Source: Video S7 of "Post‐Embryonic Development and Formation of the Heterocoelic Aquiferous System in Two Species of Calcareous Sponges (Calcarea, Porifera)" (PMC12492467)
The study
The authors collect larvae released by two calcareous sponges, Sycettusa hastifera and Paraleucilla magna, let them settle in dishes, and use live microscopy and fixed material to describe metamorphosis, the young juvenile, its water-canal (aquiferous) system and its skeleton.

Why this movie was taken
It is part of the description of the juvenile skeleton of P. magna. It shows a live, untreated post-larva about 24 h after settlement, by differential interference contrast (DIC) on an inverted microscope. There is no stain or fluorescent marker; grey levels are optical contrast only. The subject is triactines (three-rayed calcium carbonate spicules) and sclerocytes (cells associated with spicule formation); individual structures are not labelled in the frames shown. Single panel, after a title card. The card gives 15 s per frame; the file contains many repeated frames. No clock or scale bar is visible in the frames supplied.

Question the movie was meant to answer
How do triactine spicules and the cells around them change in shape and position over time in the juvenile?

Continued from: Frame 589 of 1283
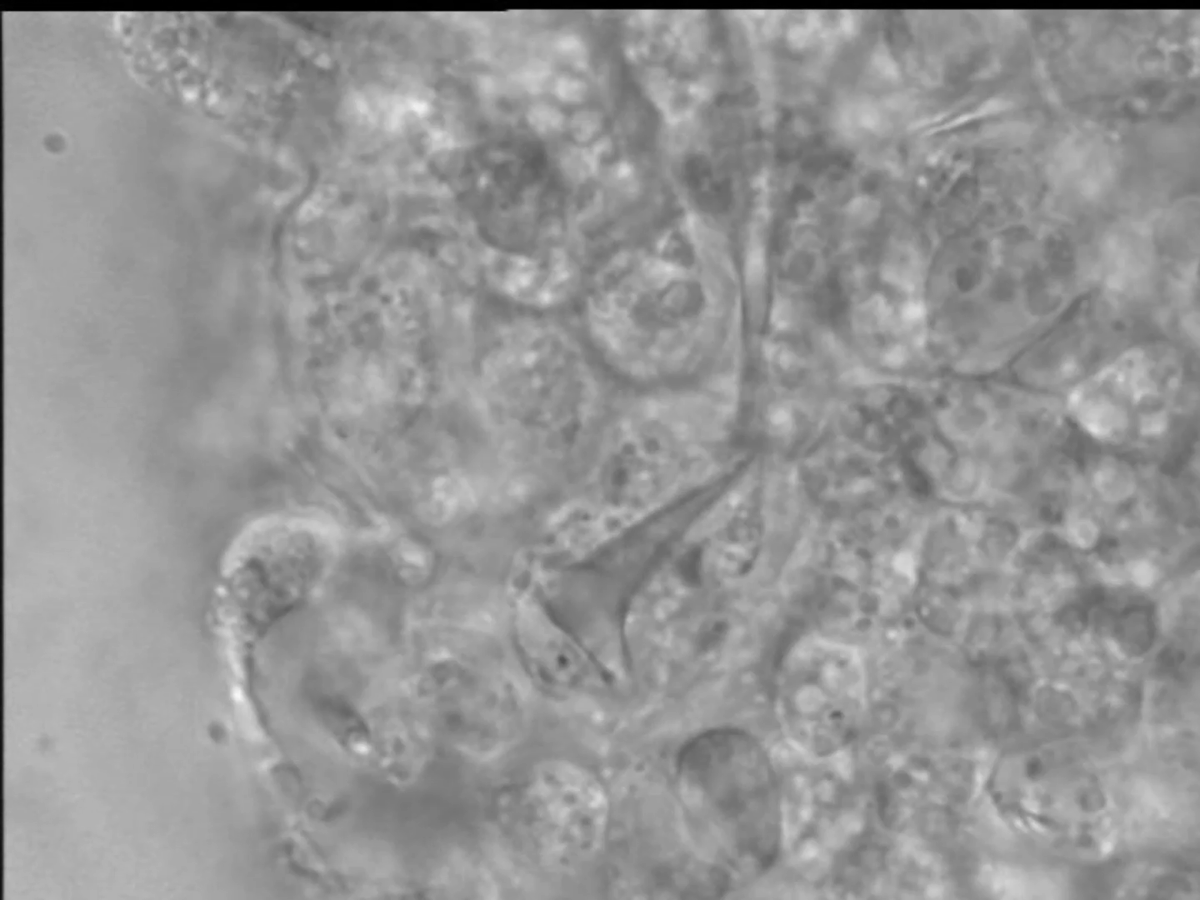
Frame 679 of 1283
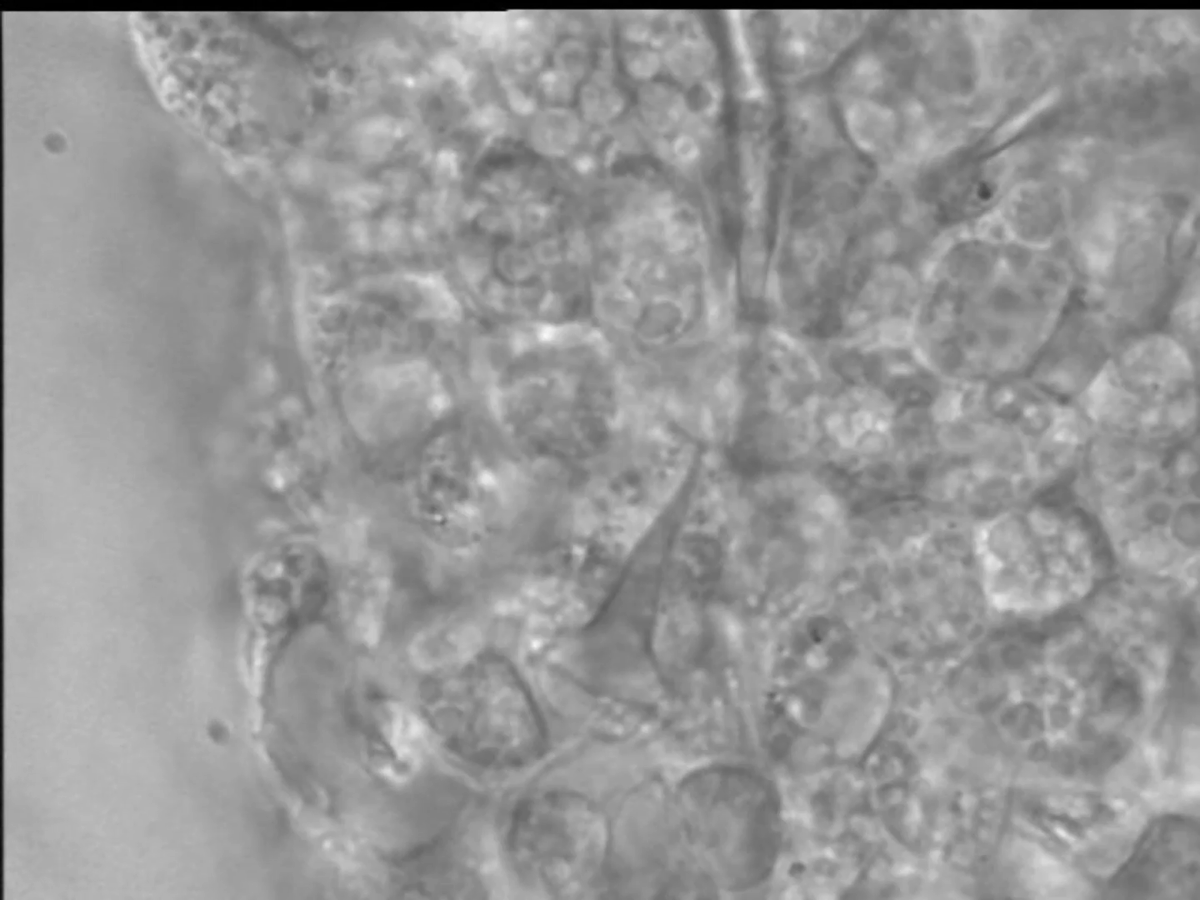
The triactine and its sclerocytes turn again, by about twenty-five degrees, so the near-stop in my last note was only a pause. The turn runs fairly steadily through the interval. Its three-rayed base moves inward while the long tip moves toward the body margin by about the same distance, so the spicule pivots around the middle of its long ray. That would need opposing pushes or pulls at its two ends, from its own cells or from neighbours. A rounded granular cell comes into clear view between the margin and a short ray midway through; it may push the base, or simply fill the space it vacates.

The sclerocytes adjust with the turn: the clear compartment between the short rays collapses again into a granular strip, while an oval cell becomes distinct along the long ray's inner side. The long ray is about as long as before, so its lengthening has paused or is hidden by tilt.

Deeper inclusion-filled cells flatten against one another, and one then rounds up, so the packing remains fluid.

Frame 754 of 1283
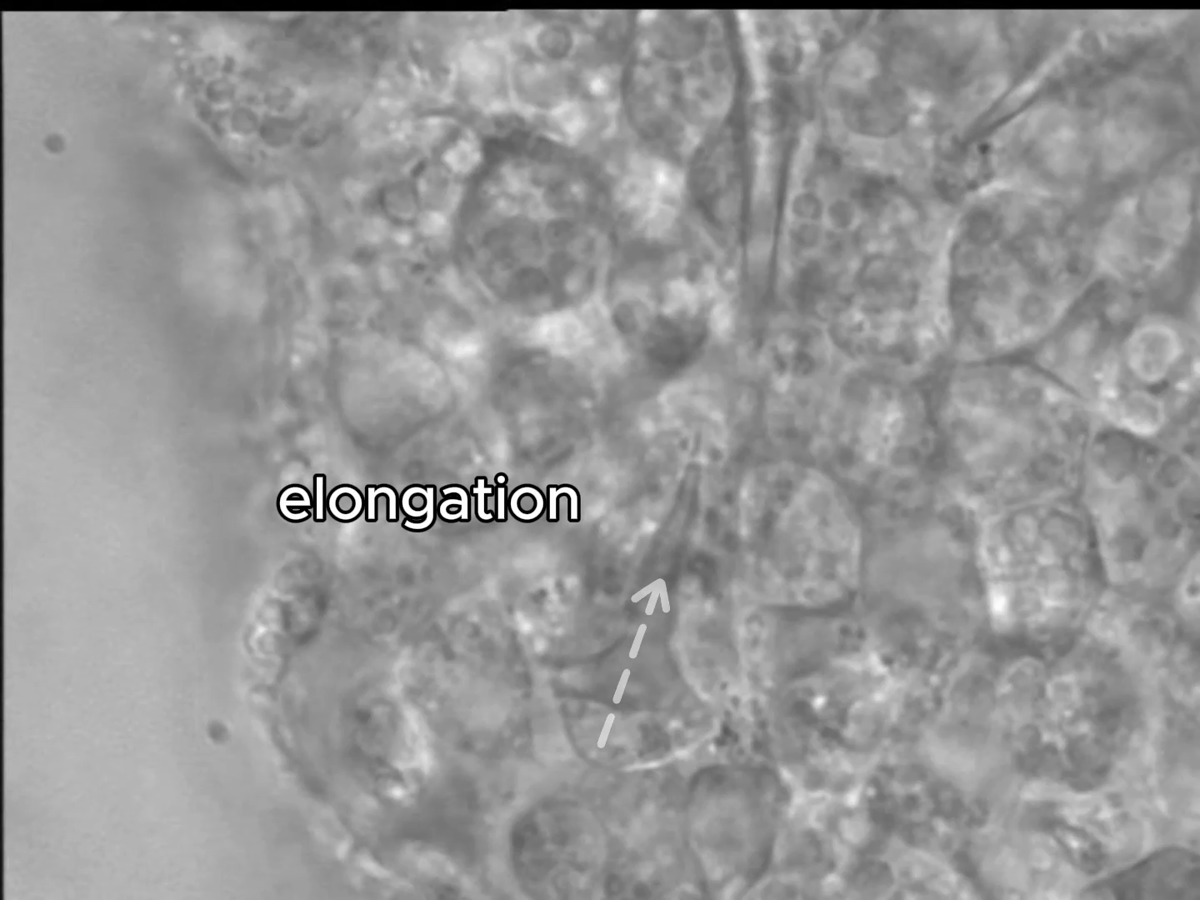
The triactine holds its orientation after its swing, and its sclerocytes remain closely wrapped around it. The movie's label now says the long ray is elongating toward its tip, where founder-type growth would be expected. The tip itself hardly advances over this interval, however, and the spicule's edges soften as if tilting or leaving focus. The label therefore fits the lengthening seen earlier better than anything measurable here.

Midway, a thin-walled granular cell briefly shows as a rounded cap over the long tip, and granules remain there. This is the clearest founder-like position so far, though its role is still inferred. The cell between the short rays opens again from a granular strip into a rounded compartment, repeating its earlier reversible change.

Around the complex, inclusion-filled cells still deform: one beside the rod narrows into a teardrop with a dark end, and its neighbour rounds up. The triactine stays still meanwhile, so such jostling alone does not necessarily turn it.

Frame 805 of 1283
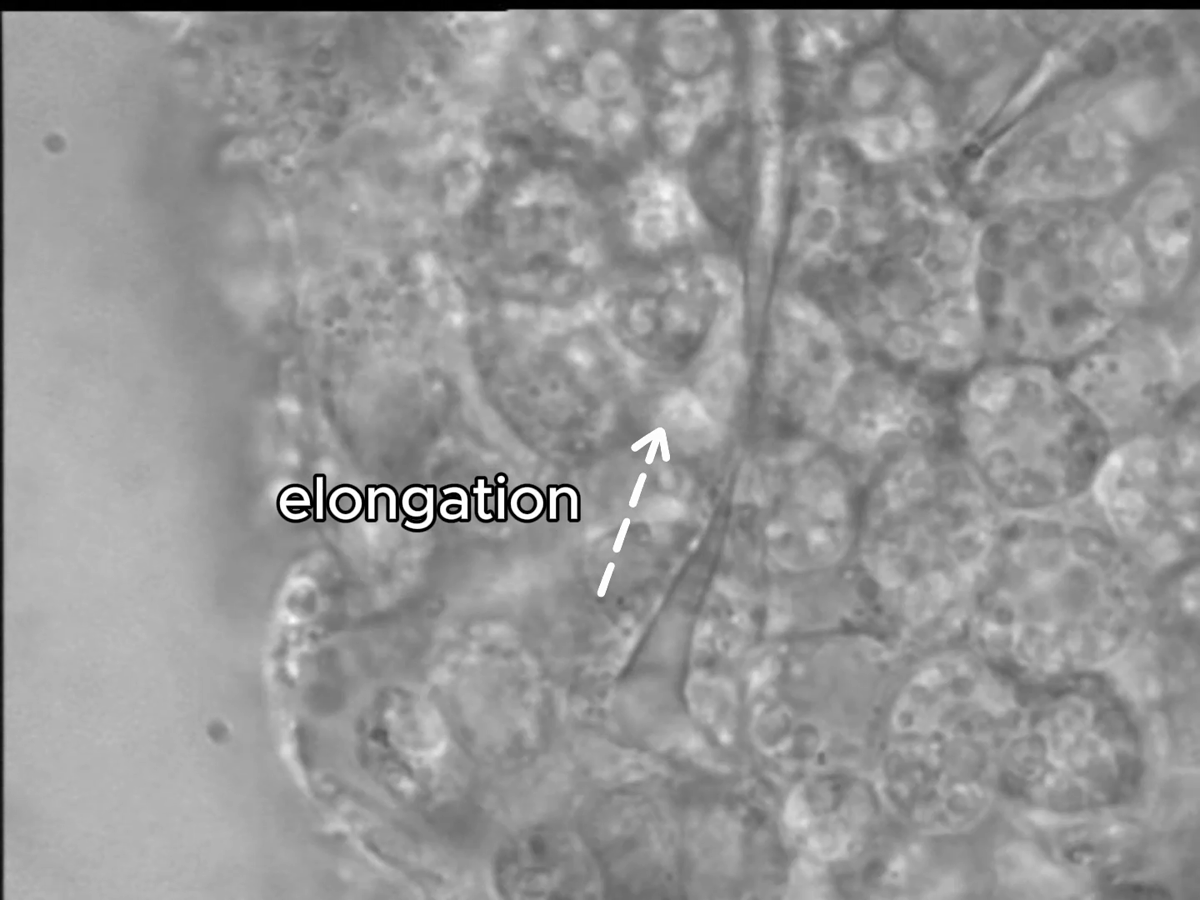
The triactine's long ray now shows as a slender cone, wide at its base and tapering beside the neighbouring rod. That shape fits calcite being added at the tip while older parts thicken, and the ray reaches somewhat farther from its base than before. Much of this sharpens late, however, just as both rod-like spicules also show clearer tips and one short ray blurs, so a shift in depth or tilt could explain the gain. The spicule also drifts sideways toward the rod.

The rod now tapers well beyond where it had faded from view, so its earlier "end" was not its true tip; that weakens my use of it to judge the long ray's reach.

A small granular cell stays in the angle between the long ray and a short ray, while the compartment between the short rays shrinks, then loses clear outline. Deeper inclusion-filled cells stay packed but change shape: a blocky one softens against its neighbours, while a many-sided one becomes rounder, consistent with continued rearrangement.

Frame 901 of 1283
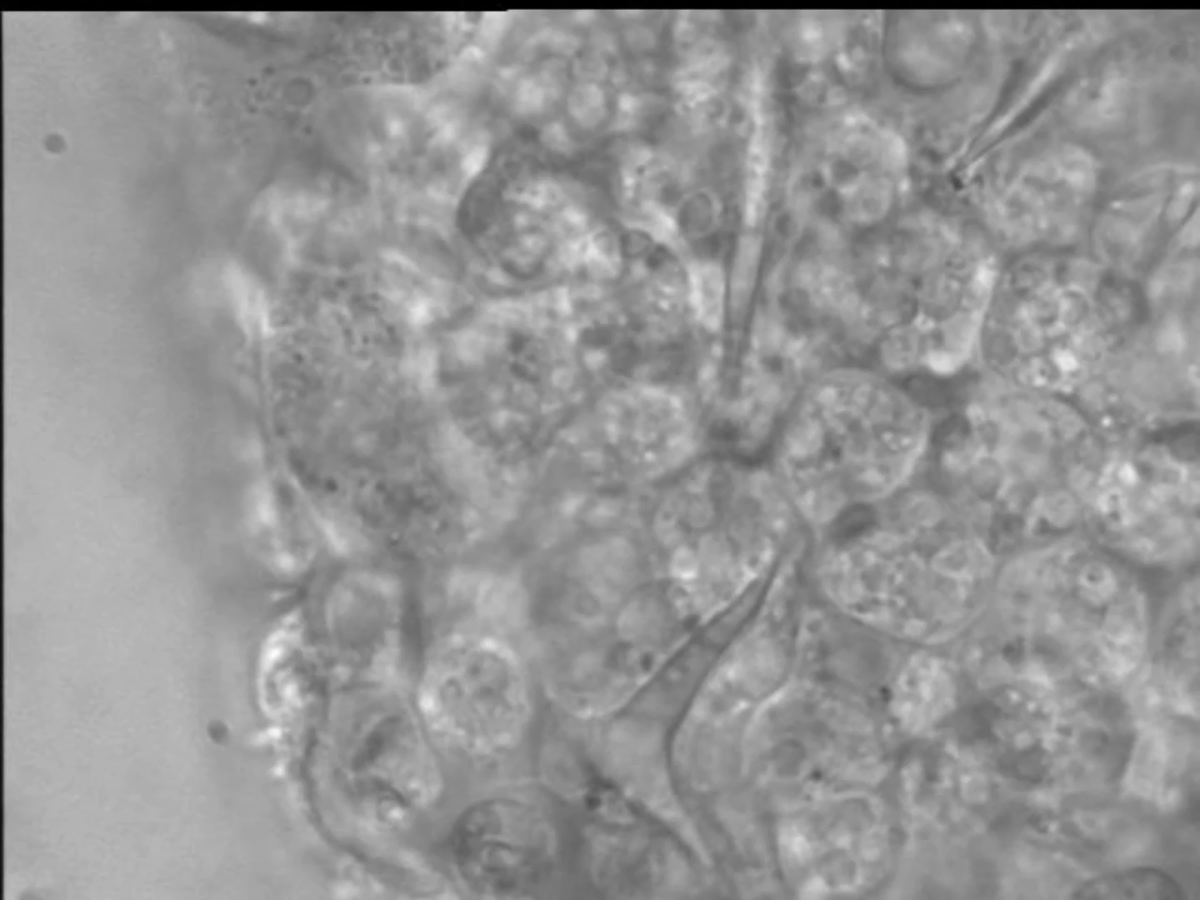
The sclerocytes and their triactine turn together again, now in the opposite sense to all earlier large turns, and the long ray swings away from the neighbouring rod. The turn is about twenty degrees, mostly in the first half, and during it the base stays nearly in place while the tip moves deeper into the body, so this time the pivot is near the base. In the second half, base and tip slide together by about a quarter of a cell width, farther from the rod. A granular cell fills the gap left between tip and rod, so it probably followed the opening rather than causing it.

The long ray is no longer than before. Its tip had lain almost in line with the rod's faint end, so the gain in reach I noted last was probably partly overlap. One short ray now extends much farther, tapering clearly; this appears as the spicule turns, so tilt into focus is likelier than rapid calcite growth.

A rounded, granule-bearing compartment becomes distinct along the outer side of the long ray, while stretched cells line its inner side. Deeper inclusion-filled cells round up and separate from one another, so the packing loosens locally.

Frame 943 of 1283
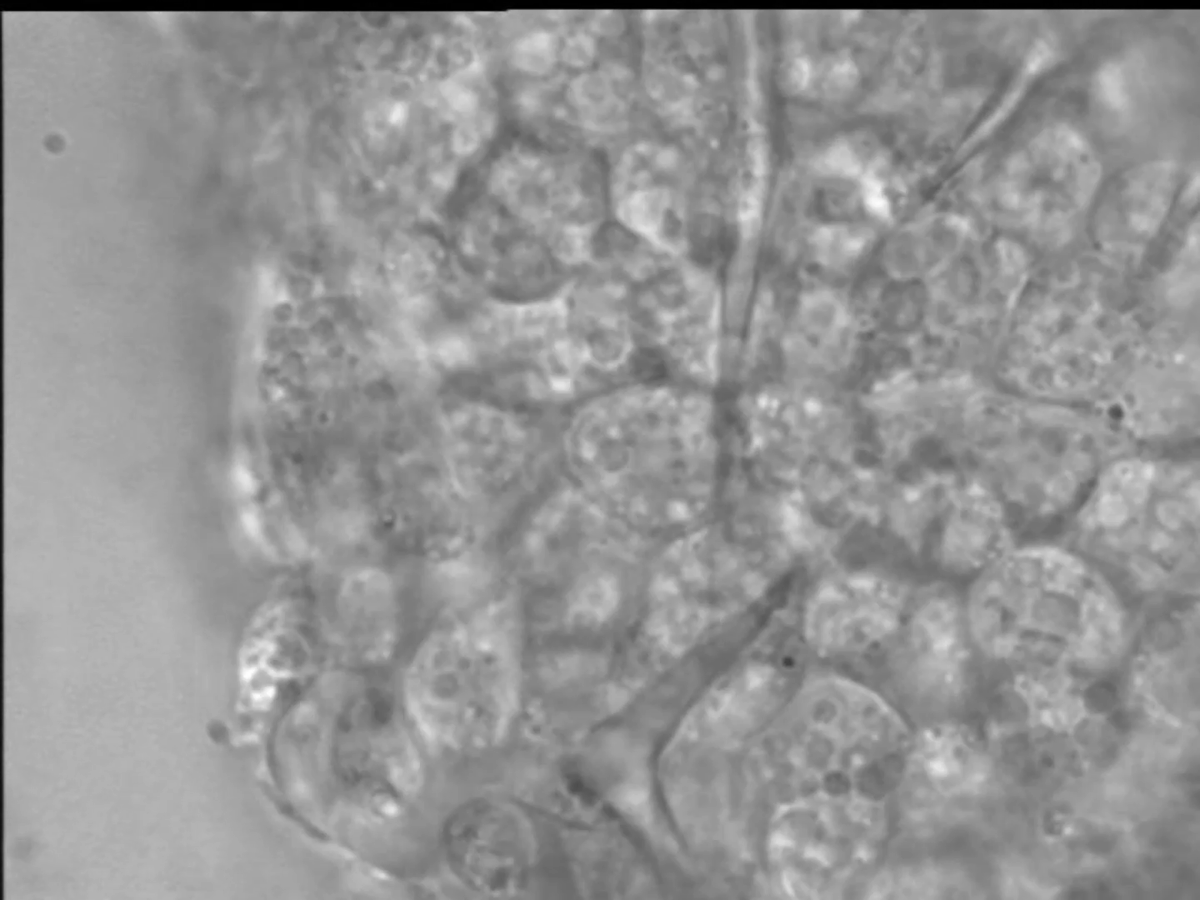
The triactine and its sclerocytes drift toward the body margin, with only a slight turn. Base and tip move gradually in nearly the same direction, by about a quarter of a cell width, while the rod stays nearly in place, so the complex is translating rather than pivoting as before. The adjacent margin, with the surface layer over the small spicule, also shifts outward by a similar amount, which suggests that local tissue movement may carry both.

The sclerocytes change their fit again. The rounded compartment along the long ray's outer side loses its outline, while dark granules persist between the short rays. The long ray is no longer but looks broader, which would fit calcite thickening, though its softer edges make tilt or focus at least as likely. The apparently extended short ray now looks shorter, supporting tilt over growth.

A dark, narrow extension now continues past the rod's clear shaft, pressed between rounded granular cells. It may be the tapering tip, a sclerocyte sheath or merely their shared border. Inclusion-filled cells also come into clearer outline beside the triactine's inner side, so the loosening I noted was temporary or limited to one depth.

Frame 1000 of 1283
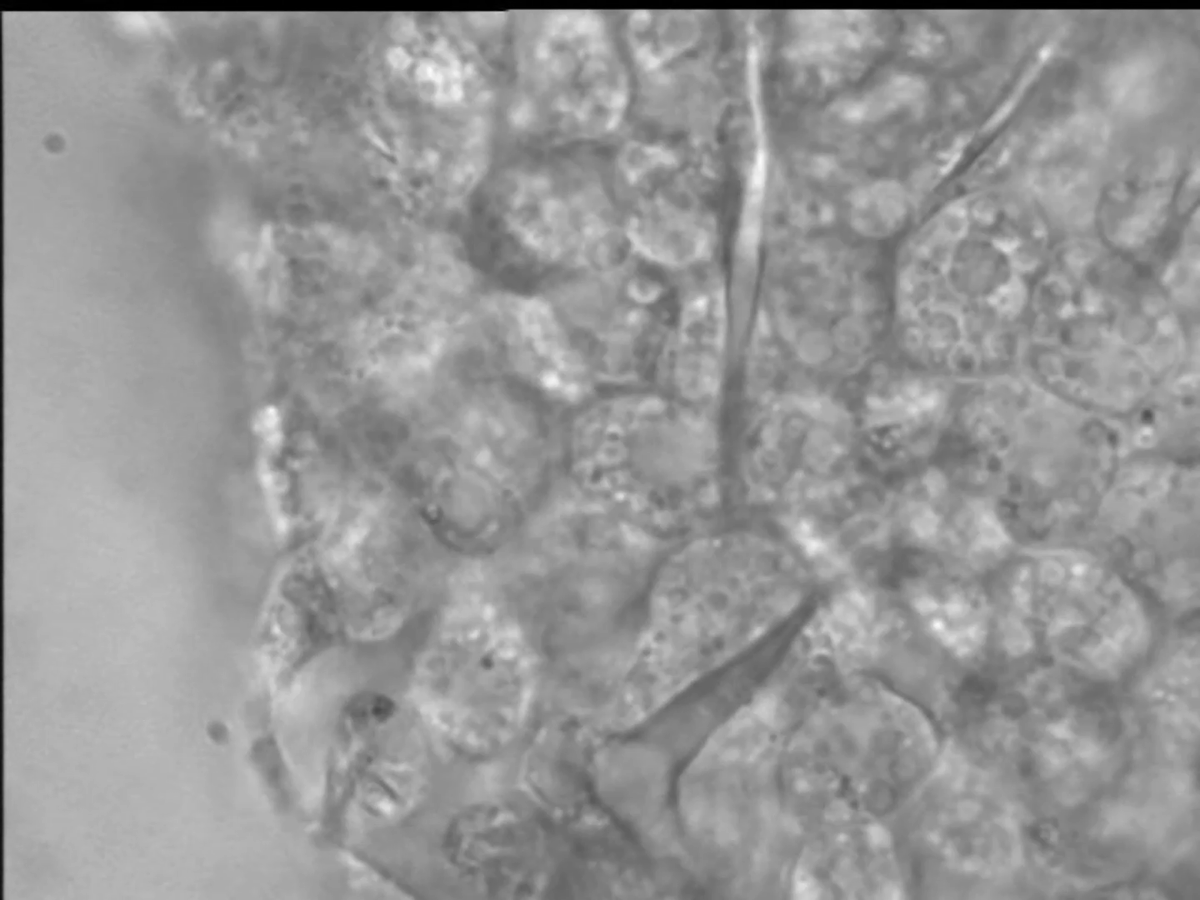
The triactine's complex reverses its outward drift and moves slightly inward, while the long ray turns by only a few degrees. The adjacent body margin also draws in as the rod barely shifts, so local contraction or cell crowding at the margin probably carries them together.

At that margin, by the end, a slender ray comes into view beside the small spicule and converges on a corner of the surface, where it blurs into a dark point. The mineral may now be propping up the covering layer there, although a focus change could reveal a ray that already reached it, and it may belong to a second spicule.

The triactine's long ray becomes a crisp, straight-sided cone midway through, with little change in reach. This looks more like the ray levelling in focus than new calcite, so the broadening I noted last was probably optical. A large inclusion-filled cell gradually comes into clear outline between the rod's end and the ray, flattened against the ray's outer side. It may be a neighbour pressing there rather than a sclerocyte.

The dark extension beyond the rod persists while the cells beside it are reshaped, and the shaft now tapers smoothly into it, favouring a true tip or sheath over a shared border.

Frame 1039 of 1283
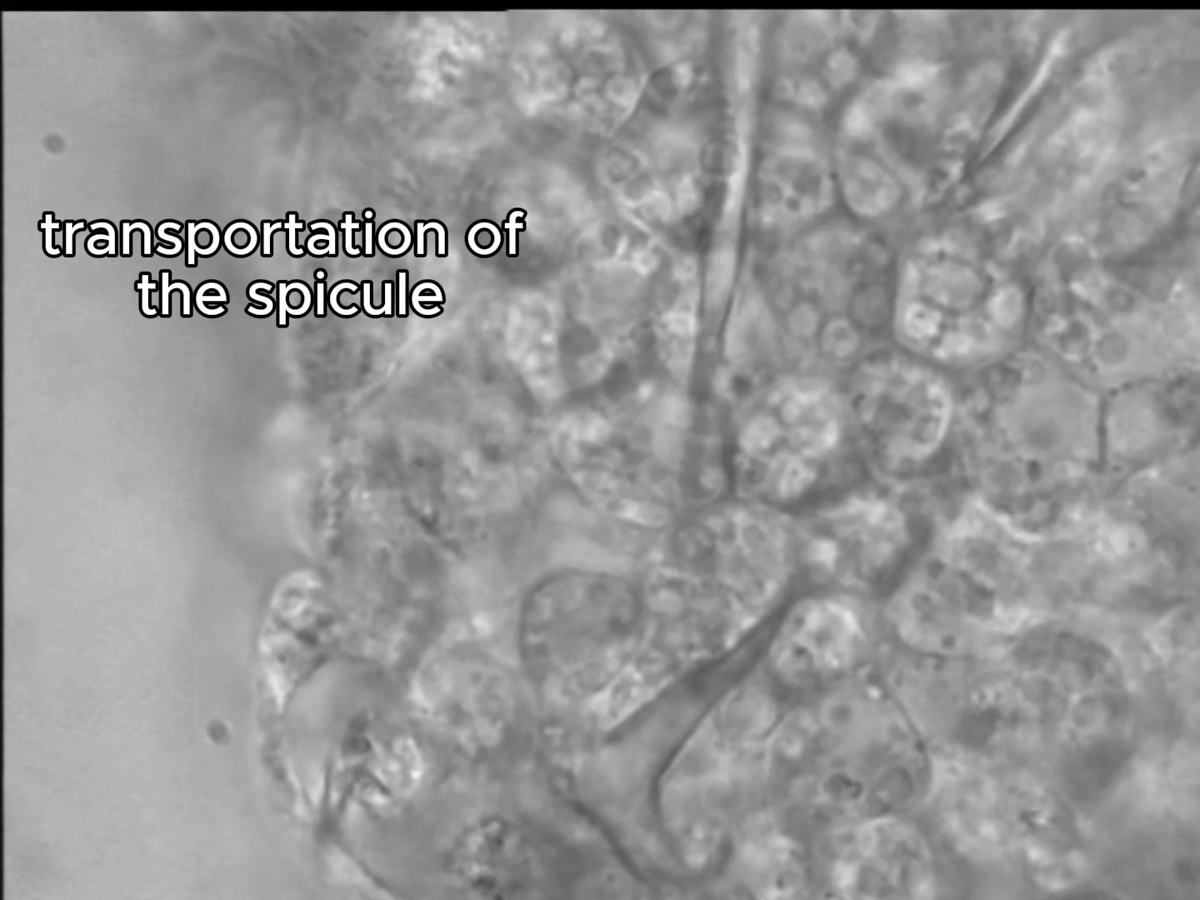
The tissue around the triactine keeps flowing while the spicule itself makes only small moves. The movie's label now reads "transportation of the spicule", so the authors interpret these shifts as cells carrying the mineral, although the label does not single out one spicule. Over this interval the triactine's long ray steepens slightly with little net travel, so transport rests mainly on the earlier turns and drifts.

The rod, which barely moved before, gradually leans so that its inner end shifts toward the margin. A clear wedge becomes visible along its other side, possibly a sclerocyte stretched against the shaft. The cell with the smooth area keeps its place as the rod closes on it, narrowing or covering that area.

A rounded granular cell becomes distinct along the long ray's inner side near its tip, where a founder cell could sit, but it may be a passing neighbour. The inner short ray's edge now follows farther, ending in a curved outline that probably belongs to an enclosing cell; tilt or focus could explain this without growth.

